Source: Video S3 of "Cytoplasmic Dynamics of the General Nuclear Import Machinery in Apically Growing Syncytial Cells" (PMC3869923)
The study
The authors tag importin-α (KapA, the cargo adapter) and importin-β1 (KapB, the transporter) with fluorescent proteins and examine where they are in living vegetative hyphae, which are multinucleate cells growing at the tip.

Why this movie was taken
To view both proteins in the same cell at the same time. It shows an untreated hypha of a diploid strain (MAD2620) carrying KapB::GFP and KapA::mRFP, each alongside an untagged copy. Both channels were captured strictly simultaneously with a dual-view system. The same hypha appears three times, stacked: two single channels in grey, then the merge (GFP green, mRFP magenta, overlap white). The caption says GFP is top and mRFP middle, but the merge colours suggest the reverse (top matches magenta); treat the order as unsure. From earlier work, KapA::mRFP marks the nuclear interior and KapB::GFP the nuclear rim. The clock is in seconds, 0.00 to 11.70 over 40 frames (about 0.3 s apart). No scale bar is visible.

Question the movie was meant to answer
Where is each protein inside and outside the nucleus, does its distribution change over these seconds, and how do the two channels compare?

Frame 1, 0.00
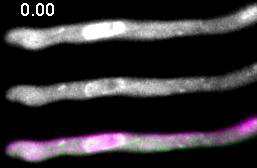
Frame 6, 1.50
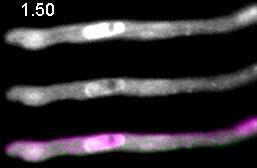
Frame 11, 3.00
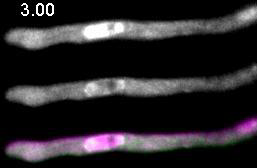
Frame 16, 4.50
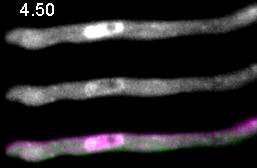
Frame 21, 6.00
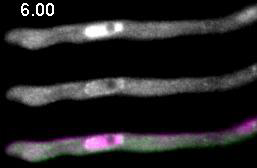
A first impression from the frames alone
The same fast patches carry both importin signals and run in both directions. Seen: a streak between nucleus and tip moves tipward in frames 1-4 in both channels. Later patches also show in both channels in several frames: tipward behind the nucleus at about 1.20-2.40 and 9.00-10.50, away from the tip at about 3.00-4.50. Capture is simultaneous, so one object passing two separate exposures cannot explain the match. Known: the study's captions report moving patches for each importin alone and less movement without kinesin-3 UncA. New here is that both signals share single objects. Inference: KapA and KapB may ride as an import complex, perhaps with undelivered cargo, on endosomes or another motor-driven carrier. This could move import complexes along a long cell faster than diffusion. Bleed-through or autofluorescence remains possible.

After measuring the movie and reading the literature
Two import proteins travel together in moving patches
In one fungal cell, small patches that race both towards and away from the tip carry the signals of both nuclear import proteins, which is what the source paper reports and plots from this same movie.

Importin-alpha (KapA) and importin-beta1 (KapB) carry proteins into nuclei. The first reader saw fast patches in both channels and proposed that the two ride together. The observation holds in this one hypha, but it is the source paper's own result for this very movie.

Two limits come first. No single-tag hypha was shown through the dual view and no untagged hypha was available, so leakage and autofluorescence cannot be ruled out directly. And the authors could not demonstrate direct interaction by split-YFP.

The merge colours show that the top panel is mRFP and the middle GFP; the caption is swapped. With bleaching and static structure removed, the channels fluctuate together in the same frame (r = 0.37 and 0.39 on the two sides of the nucleus), and this is gone by two frames. Of the 12 strongest GFP tracks, 7 have a clear mRFP partner; of the 12 strongest mRFP tracks, 11 have a GFP partner. Chance, from shifting one channel in time, gives about 1 and at most 4. Among those 11, 7 run tipward and 4 away. Not everything agrees: the best streak matches in frames 1-5 but not frame 6, it did not pass a weaker single-track test when seeded from GFP, and 2 of 12 GFP tracks have little mRFP.

Could the red be leaked green light? Intensity alone allows it. But mRFP bleaches faster than GFP, and the red part of the patches fades with it: the slope on green falls from 0.38 to 0.18, and fading with mRFP fits better than a constant leak. The interval still allows some leak. The patches are mostly excesses rather than gaps, which counts against displaced cytosol.

Each protein alone makes tracks both ways in its one wild-type movie. Without kinesin-3 UncA, KapA tracks are absent in one movie, while KapB keeps a few short, turning ones in another. Correlation with the endosome marker is weak.

The paper states that patches 'composed of both karyopherins' move simultaneously in both directions and marks two on paired kymographs, one being this streak. It also discusses complexes, motors, endosomes and cargo. The nearest other paper I opened, PMC2718615, concerns importins and dynein in injured axons.

So the claim of novelty is wrong; my only addition is a count and a leak test. Shared patches are likely (about 75%); a direct complex, its motor and any cargo are inferred. Interest is low.

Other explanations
1. GFP leaking into red, about 12%. For: 11 of 12 mRFP tracks have a GFP partner but only 7 of 12 GFP tracks an mRFP one, which leak could give (so could lower mRFP signal); the cytoplasmic ratio alone allows a coefficient up to 0.6; the CI on constant leak is wide. Against: slope falls as mRFP bleaches; in S4 a GFP spot of 248 (about 125 around it) has only about 5 extra grey levels in red, though fluorophore and display scale differ.
2. Red leaking into green, <3%: the clipped red nuclear interior is not correspondingly bright in green.
3. Autofluorescent granules, about 4%: would appear in both; against, red patches fade with mRFP. No untagged movie, so not directly tested.
4. Cytosol displaced by moving organelles, about 6%: dark gaps would co-vary; against, residuals skew positive (0.29 red, 0.58 green) and the streak begins as a 33-51% excess.
5. Early endosomes as carrier (a sub-hypothesis): S4 correlation only up to r=0.15 and off zero shift; the paper reports a minor pool with RabA and many patches without.

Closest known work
PMC3869923 (opened): same movie, same finding, same interpretation. All that is left as new is a time-shifted count and a leak test. PMC2718615 (opened in part): says dynein carries importin-mediated retrograde signalling complexes in injured axons; differs in being neurons, retrograde and a simulation. PMC9882315 (abstract only): Woronin bodies hitchhike both ways on early endosomes in A. nidulans; different cargo.

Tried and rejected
Bleach-normalised slopes looked constant, as constant leak would if bleaching were not divided out; that was my normalisation, and raw slopes fall. The first per-track null was weak and autocorrelated and was replaced by a count against time shifts, whose 21 shifts are also not independent. The lag-3 profile for the other movies was not interpreted because static or jittering spots contribute. S4 registration is uncertain.

